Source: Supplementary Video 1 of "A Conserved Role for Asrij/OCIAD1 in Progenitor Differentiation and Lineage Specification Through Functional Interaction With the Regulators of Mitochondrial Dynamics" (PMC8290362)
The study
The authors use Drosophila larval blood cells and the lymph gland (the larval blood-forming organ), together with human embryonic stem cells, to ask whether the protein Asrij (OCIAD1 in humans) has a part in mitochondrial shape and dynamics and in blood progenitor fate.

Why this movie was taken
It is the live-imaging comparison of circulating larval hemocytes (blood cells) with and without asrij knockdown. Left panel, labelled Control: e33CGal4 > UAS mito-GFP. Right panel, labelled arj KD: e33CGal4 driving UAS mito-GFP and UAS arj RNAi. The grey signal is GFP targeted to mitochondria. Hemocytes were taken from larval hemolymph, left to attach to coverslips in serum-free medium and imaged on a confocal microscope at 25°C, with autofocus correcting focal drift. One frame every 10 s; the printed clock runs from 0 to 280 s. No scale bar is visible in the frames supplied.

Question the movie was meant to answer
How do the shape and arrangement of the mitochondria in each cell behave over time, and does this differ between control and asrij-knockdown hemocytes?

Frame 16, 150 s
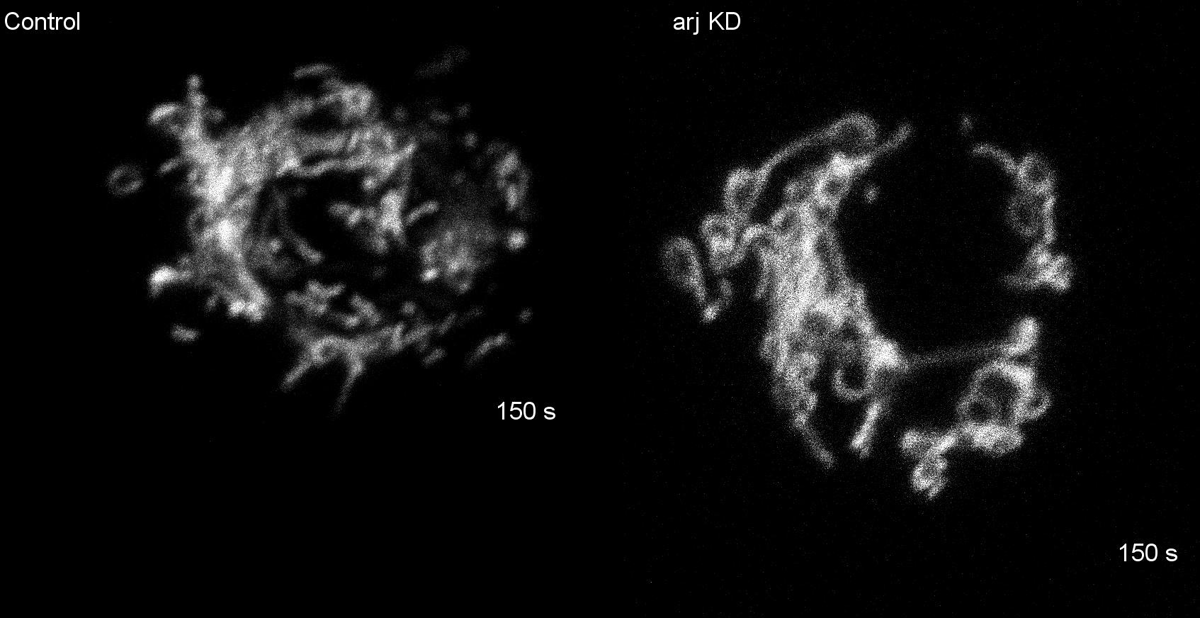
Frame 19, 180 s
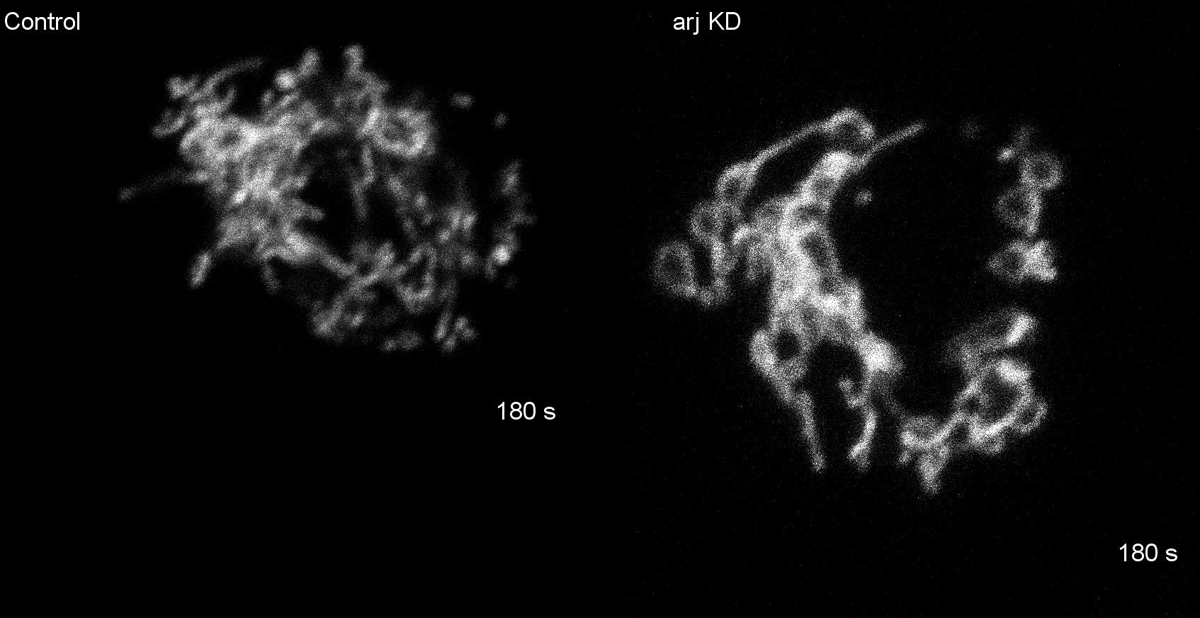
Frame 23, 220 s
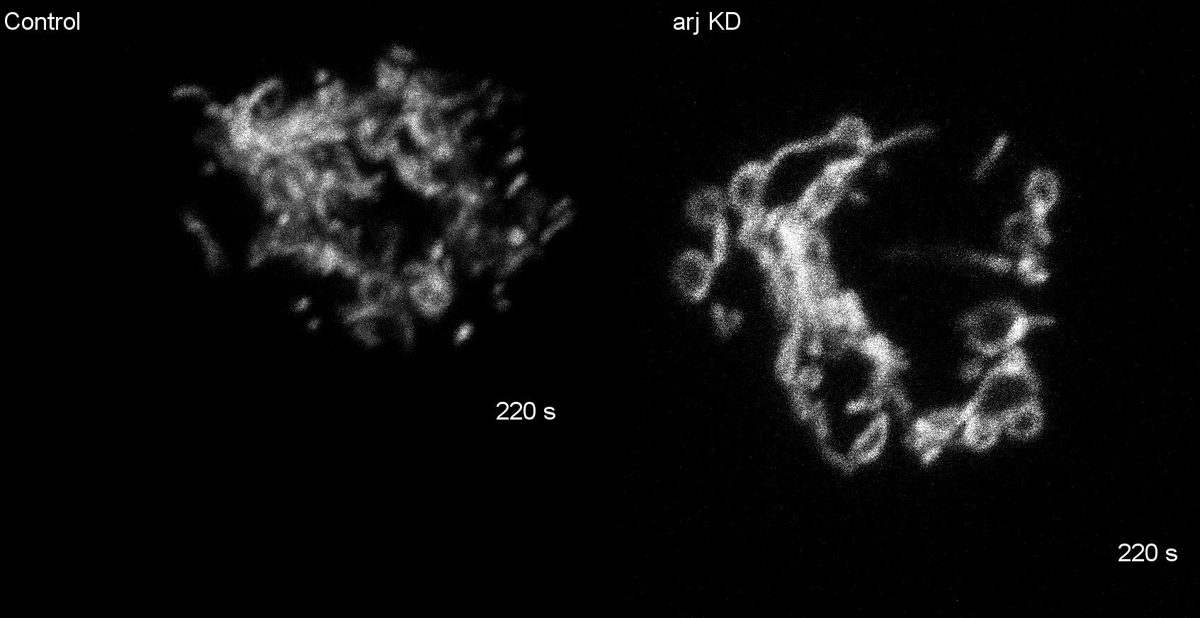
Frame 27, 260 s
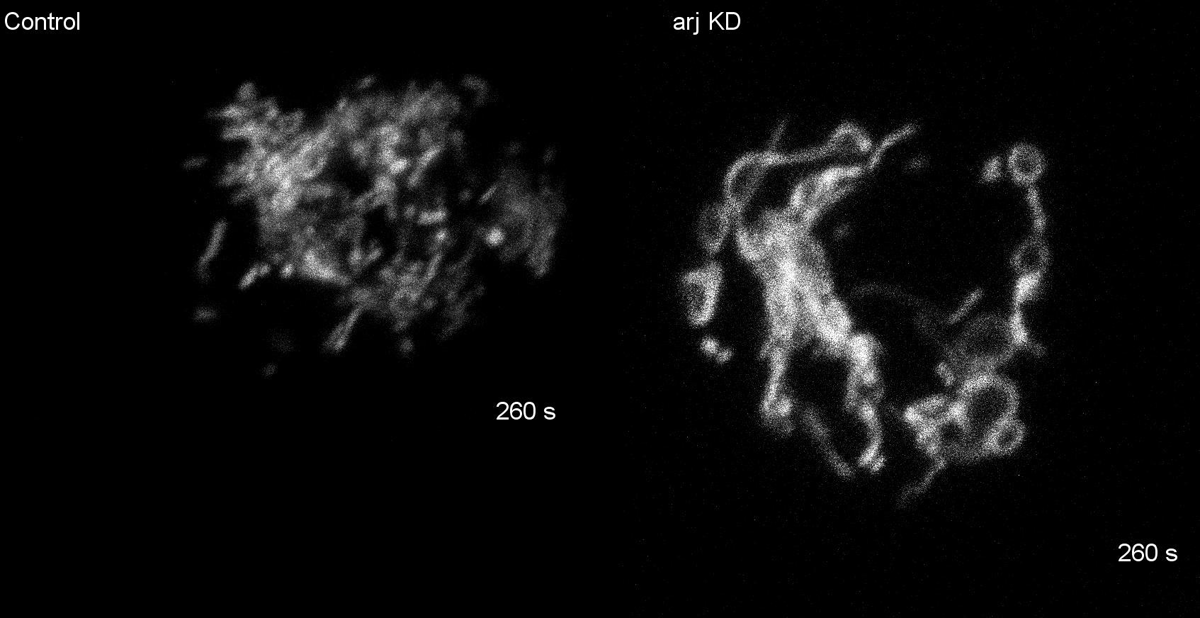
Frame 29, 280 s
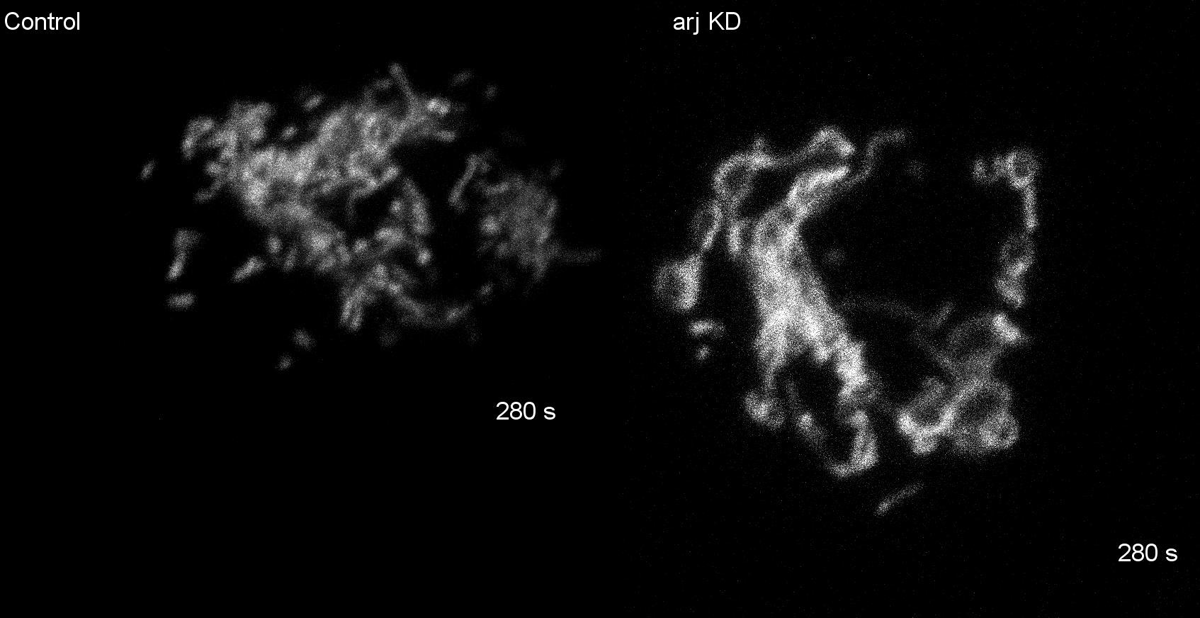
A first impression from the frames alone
A long, dim, very thin mitochondrial tubule extends across the empty region, thins at its base and swings as a free piece. From 200 s a tubule much dimmer and thinner than its neighbours extends from a small clump. It crosses much of the empty region, nearly parts from the clump at 220 s, and later changes between straight, arched and bent forms before lying near the mesh. A low matrix signal in a long straight process fits motor-driven tubulation or a nanotunnel-like process, both known in other cells. Such processes can form when division or movement is hindered, so connectivity here might depend on pulling thin tubes as well as on fusion. A normal tubule lying partly out of focus would also look dim.

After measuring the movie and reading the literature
Dim mitochondrial strand crosses dark area, then detaches
In one asrij-knockdown fly blood cell, a faint mitochondrial strand about 3 micrometres long appears across the dark central region within ten seconds and slowly parts from the cluster it came from; it is dim but not measurably thin, so it may either lie a little out of focus or be a truly narrow tube.

What would decide this finding, a z-stack with an outer-membrane marker and a microtubule marker, does not exist for this movie, and all that follows is one strand in one knockdown cell.

Mitochondria in this cell surround a dark region, probably the nucleus (inference). At 190 s a stub points into it from a small cluster. Ten seconds later a faint strand of about 2.2 um is there, and by 230-250 s it is about 3.4 um long (scale inferred from Fig. 2A). The region was empty in frames 14-20. The strand is present in 9 of 9 remaining frames, arches and straightens, and ends beside the mesh. No repeated frame or focus jump explains it. The first reader saw something real.

Two points need changing. 'Very thin' is not shown: the tail carries about 0.38 of the signal of its own bright end but is not narrower (median 11.1 against 8.9 px; isolated tubules 10.2), and simulated tubules of that brightness return their true width. Dimness is measured; calibre is below what the optics resolve. And the base does not part at 220 s. Gap signal falls 59, 46, 35, 24, about 16, then 5, reaching background only at about 270 s. Over 250-270 s the bright end moves about 43 px and the cluster about 7, so drift is not the whole motion.

Out-of-focus ordinary tubule, or pulled thin one? Dimness without narrowing, a tail that brightens while the head dims and hazy neighbours favour focus, at about 0.5. Against it, dimmer stretches are not wider (rho -0.12, p=0.31, n=72), and the bright-to-dim step travels with the piece. Genuine tubulation keeps about 0.4. Motor pulling is untested. So is any role of asrij: there is one cell per genotype, two other dim strands occur in this same cell, and the ridge search failed to discriminate in the crowded control.

The source paper shows the strand, unmarked, in the 200 and 250 s stills of Fig. 2A, and discusses only variance in branch and junction counts; Fig. 1 and supplementary figures S1, S2, S3 and S7 do not address it. The nearest paper opened is PMC10998583, where thin tails extend and disconnect in mammalian cells. What remains is a possible further instance in a fly blood cell, of low interest until imaged in depth.

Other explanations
1. Genuine thin pulled tubule (dynamic tubulation, nanotunnel or body-and-tail), about 0.4. FOR: at least 2 um of strand within 10 s from a stub; bright-to-dim step moves with the piece; tail leads and head follows; base narrows over about 50 s and parts; if in focus, signal ratio 0.38 would mean a diameter ratio near 0.6 (inference). AGAINST: no narrowing measured; head brightness changes too; curved, changing shape; microtubules and motors untested. 
2. Both together (thin and tilted) or another cause of low matrix signal, about 0.08. 
3. Passive carriage by the moving or contracting cell: the clump moves left about 18 px from 230 to 280 s but the head about 60, so drift is part of the motion only; it does not decide between the above. 
4. Splice, repeat or display artefact, about 0.02: 9 continuous frames, no frame anomaly. 
5. Effect of asrij loss: untestable with 1 cell per genotype, and the control search was not informative.

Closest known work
Nearest: PMC10998583 (opened at passages), tail-autotomy fission in mammalian cells: a thin tail extends from the mitochondrial body and disconnects at the junction or along the tubule (6-14% of fission events); most tubules carry matrix. Same: extension then parting. Differs: here the dim tail stays with a bright piece and that piece parts from the cluster; no markers. Left as new: only a possible instance in a fly blood cell. 
PMC7478960 (opened at passages): KIF5B-driven dynamic tubulation, thin (<=200 nm) and thick (>200 nm) tubules; calibre here is unresolved, so either would fit. 
PMC10215794 (opened at passages): review of mitochondrial extensions and nanotunnels (90-210 nm), microtubule and motor dependent. 
PMC6513570 (opened at passages): free-ended and connecting nanotunnels in fixed human muscle. 
PMC4441460 (opened at passages): mito-GFP morphology in larval hemocytes, single exposures; no moving strand in the passages read. 
PMC8290362: source. Wang 2015, Huang 2013, Lavorato 2017, Vincent 2017: seen only as references, not opened.

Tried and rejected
Thinness from widths: not supported. Low-signal bias in width: rejected by simulation. Amplitude-width test of defocus: null, against my preferred reading. Whole-segment widths up to 20 px in frames 21-23: not used, noisy paths; filtered local fits there keep 11 of 20 windows and give 9.7 px, which also does not show widening. Complete break at 220 s: rejected, gap reaches background at 270 s. Drift as the whole motion: rejected. Automatic ridge search for comparable strands: fails to discriminate, hits in all 29 frames of both cells. Splices or repeats: none. Literature searches: no hemocyte report.

